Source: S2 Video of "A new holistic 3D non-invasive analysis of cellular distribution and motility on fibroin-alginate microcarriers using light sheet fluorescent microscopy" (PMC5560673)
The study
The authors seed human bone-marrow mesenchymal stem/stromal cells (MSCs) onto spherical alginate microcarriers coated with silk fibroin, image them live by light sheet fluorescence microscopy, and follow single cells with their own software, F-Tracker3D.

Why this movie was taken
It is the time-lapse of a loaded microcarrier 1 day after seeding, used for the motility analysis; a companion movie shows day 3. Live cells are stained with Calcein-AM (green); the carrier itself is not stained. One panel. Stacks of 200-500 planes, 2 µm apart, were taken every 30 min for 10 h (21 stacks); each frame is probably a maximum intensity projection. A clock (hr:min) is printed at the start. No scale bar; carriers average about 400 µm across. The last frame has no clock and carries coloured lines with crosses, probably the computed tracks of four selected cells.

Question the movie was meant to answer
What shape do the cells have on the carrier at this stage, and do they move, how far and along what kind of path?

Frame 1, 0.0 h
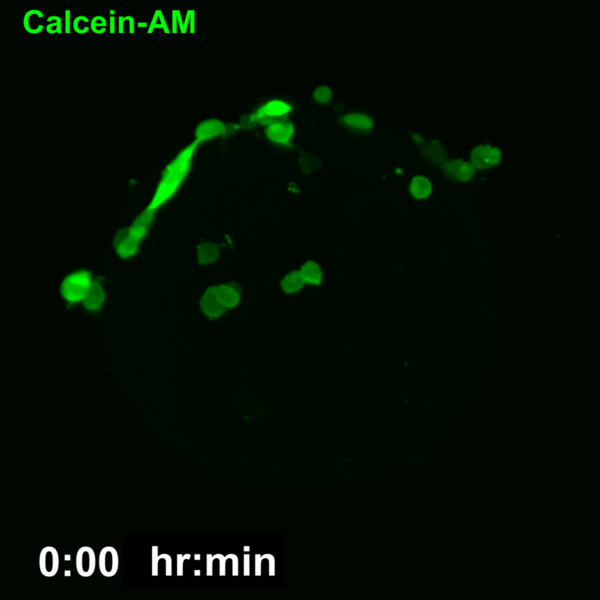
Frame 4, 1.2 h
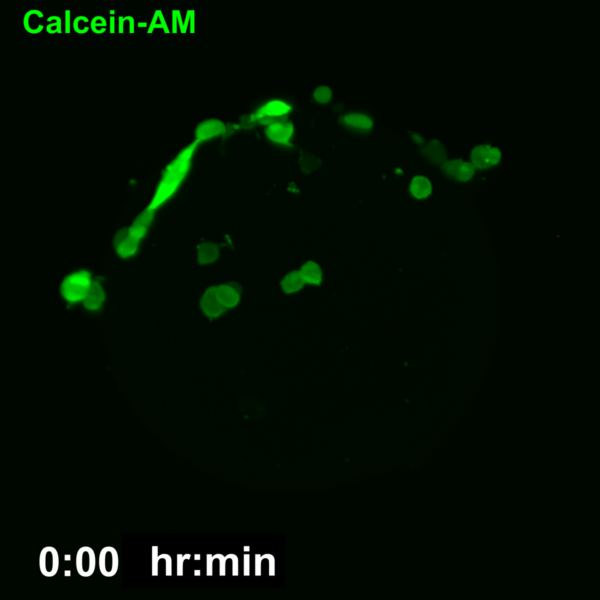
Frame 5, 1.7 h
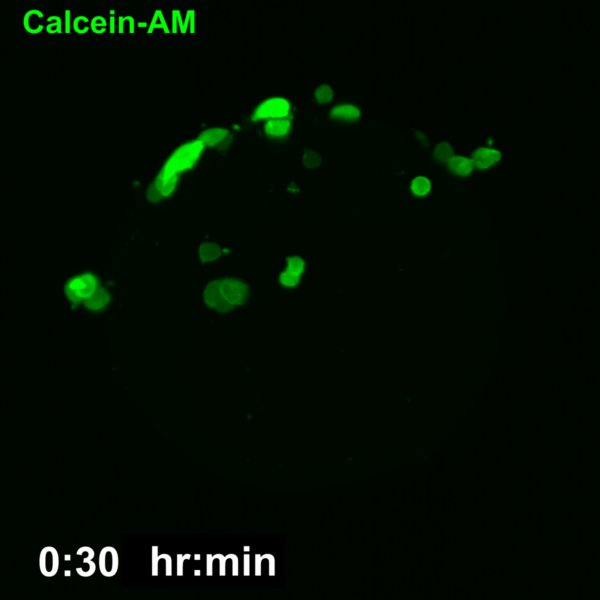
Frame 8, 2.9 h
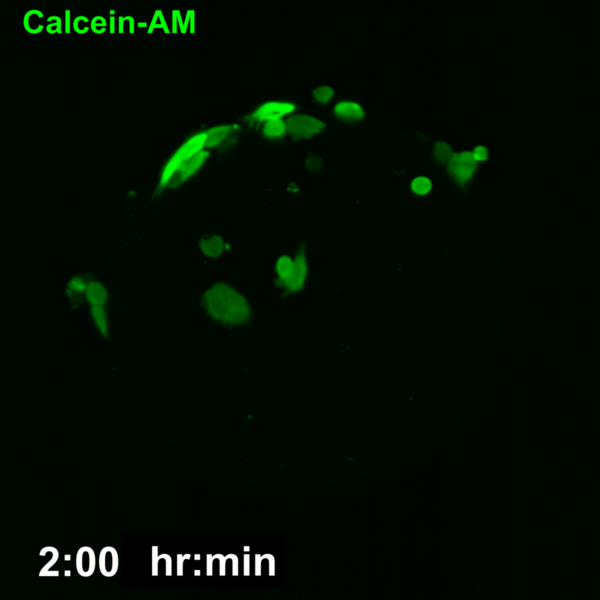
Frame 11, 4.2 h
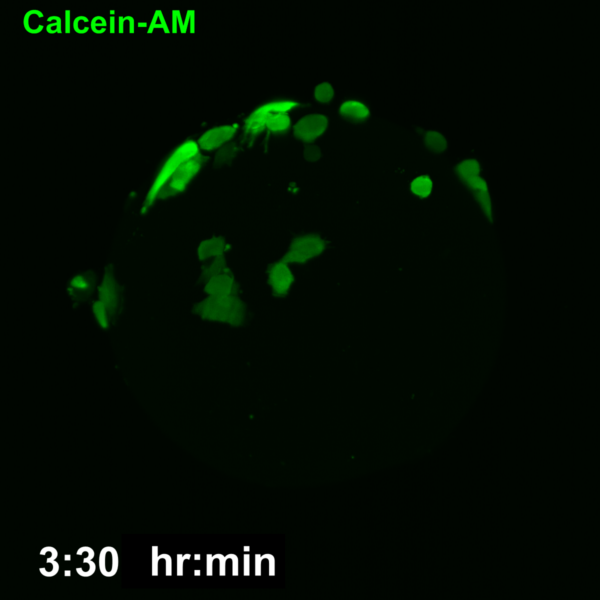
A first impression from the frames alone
Distant cells retract together in the first 30 min, then re-spread over about 2 h. Seen: between 0:00 and 0:30 the flank chain shortens, the bright tapered crown cell becomes a thick dome, pair 1 compacts, a far-flank cell loses its tail and the rod beside cell 4 shrinks to a speck. By 1:30-2:30 the flank and crown cells have tapers or flat outlines again and one cell of pair 1 is pointed. Fixed specks and the far-flank round cell rule out carrier rotation as the main cause. The notes treat these mainly as separate local events. Their coincidence suggests a shared trigger at the start of imaging, such as first light exposure, temperature, flow or handling, acting through myosin or adhesion loss. If so, 'round at 0:00, spreading later' partly describes recovery, and the first hours would bias the motility measurements. The trigger is inference; one interval cannot exclude coincidence.

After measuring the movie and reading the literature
A few cells shrink as filming starts
In the first half hour of filming, one chain of stem cells let go of part of the bead and one cell pair elsewhere drew together, while most other cell groups kept their size; this is a real but limited event, and a shared trigger is not shown.

The tests that would show a shared trigger are missing: there are no replicate carriers, dark delay, light-dose series or inhibitors, and one interval cannot exclude chance. The one other usable movie, S3, does not clearly repeat the event.

What is seen is local and real. In the first half hour the flank chain shortens by about 60 px, and small bright dots appear where its lower cell had been and stay for hours. Pair 1, elsewhere on the carrier, compacts by a quarter and then spreads. By eye the crown cell domes, a dim cell rounds and a faint flat cell disappears. 

Total cell cover falls 16%, holds, and passes its start by 2:30; no later step loses more than 5%. A background-subtracted mask agrees. This total looks like a shared response, but counting changes the picture. Only 3 of 11 groups shrink by more than 15%, and 2 of 11 once the brighter first stack is corrected. Pair 2 grows, and later intervals have up to 2 shrinking groups at the same threshold. At the lowest threshold the count does stand out, 4-5 of 10 against at most 1 later. The chain alone gives about 60% of the lost area; outside chain, crown and pair 1 the corrected net loss is nil.

The first stack is also different in itself. Carrier background drops 12% after it, static specks shift by up to 7 px and then stop, and a round cell that has nothing to retract looks smaller too. S3 has a similar background step. Yet no such change can shorten a chain or leave dots behind.

The paper does not mention the dip, and Fig 3a skips it. Its day-1 tracks nevertheless jump in the first step, in 3 of the 4 plotted cells and in the mean of 15, then nearly stall for about two hours. Part of the jump appears to lie in z and may be alignment or plane picking. The advice to treat the first step with care is therefore fair, whatever the biology.

Local detachment of weakly attached cells, enlarged by an unusual first stack, is the likeliest reading (about 45%). A shared loosening after saline staining, PBS washes and embedding is a serious rival (30%). First-light stress is less likely because equal light is followed by five hours of spreading. Retraction with residue is known in these cells, as is rounding after partial de-adhesion. Several carriers, with and without a dark wait after mounting and a dark gap after the first stack, would decide.

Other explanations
1. Shared loosening of adhesion from handling or settling: about 30%. For: staining in saline, several PBS washes, agarose embedding, then medium at 37 C; the carrier shifted slightly in this interval and was then still; partial de-adhesion rounds cells within 15 min. Against: 2-3 of 11 groups only, pair 2 grows, S3 does not clearly repeat it; PBS calcium and delay before stack 1 are not stated.
2. First stack differs in gain, depth range or real time gap and makes most of the apparent loss: about 15%. For: background 12-13% higher in the first stack of both movies, specks move, first 3D track points are offset. Against: it cannot shorten the chain or leave puncta.
3. First-light stress: about 10%. For: onset timing. Against: equal light every 30 min is followed by five hours of spreading and no second dip of this size; adaptation is not excluded. Blue light slowed PC3 cells only at high intensity over hours.
Carrier rotation as main cause is rejected: static marks move up to about 7 px, the chain about 60 px.

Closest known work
Nearest, opened: PMC9926842, human bone-marrow MSCs retract their membrane and leave fibres and migrasomes. Same: cell type, retraction, dots left behind. Differs: glass or coated dishes, membrane label; the dots here are unidentified.
Opened: PMC10165398, partial de-adhesion rounds HeLa cells within about 15 min via ROCK, leaving retraction fibres; treatment did not affect ability to respread. Differs: enzyme or EDTA trigger.
Opened: PMC3531413, fibroblasts retract within 30 min of imposed stretch, some reinforce afterwards.
Opened: PMC8718804 and PMC12738901, light alters motility or causes stress rounding with dose; no onset-only dip with recovery in passages read.
Listed only: PMC2917357.
Left as new: only the setting, a fibroin-alginate carrier at the start of light-sheet imaging; seven searches found no report of it.

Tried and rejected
Rotation as main cause: rejected. Display dimming alone: does not explain chain or pair 1, but explains most net loss elsewhere. Repeated frames: 1-4 are one stack. Whole-carrier or shared retraction: not upheld by the group count. Flank and crown saturate, so intensity was not used as volume. Misplaced or contaminated windows (top round, rod by cell 4) and the 'fin' test, which tracked only the carrier edge, were dropped. Low-threshold S3 areas follow carrier background, so a background-subtracted mask was used. Missing and not runnable: 3D sphericity (projections only), replicate carriers, dark delay, lower light, ROCK or myosin inhibition.

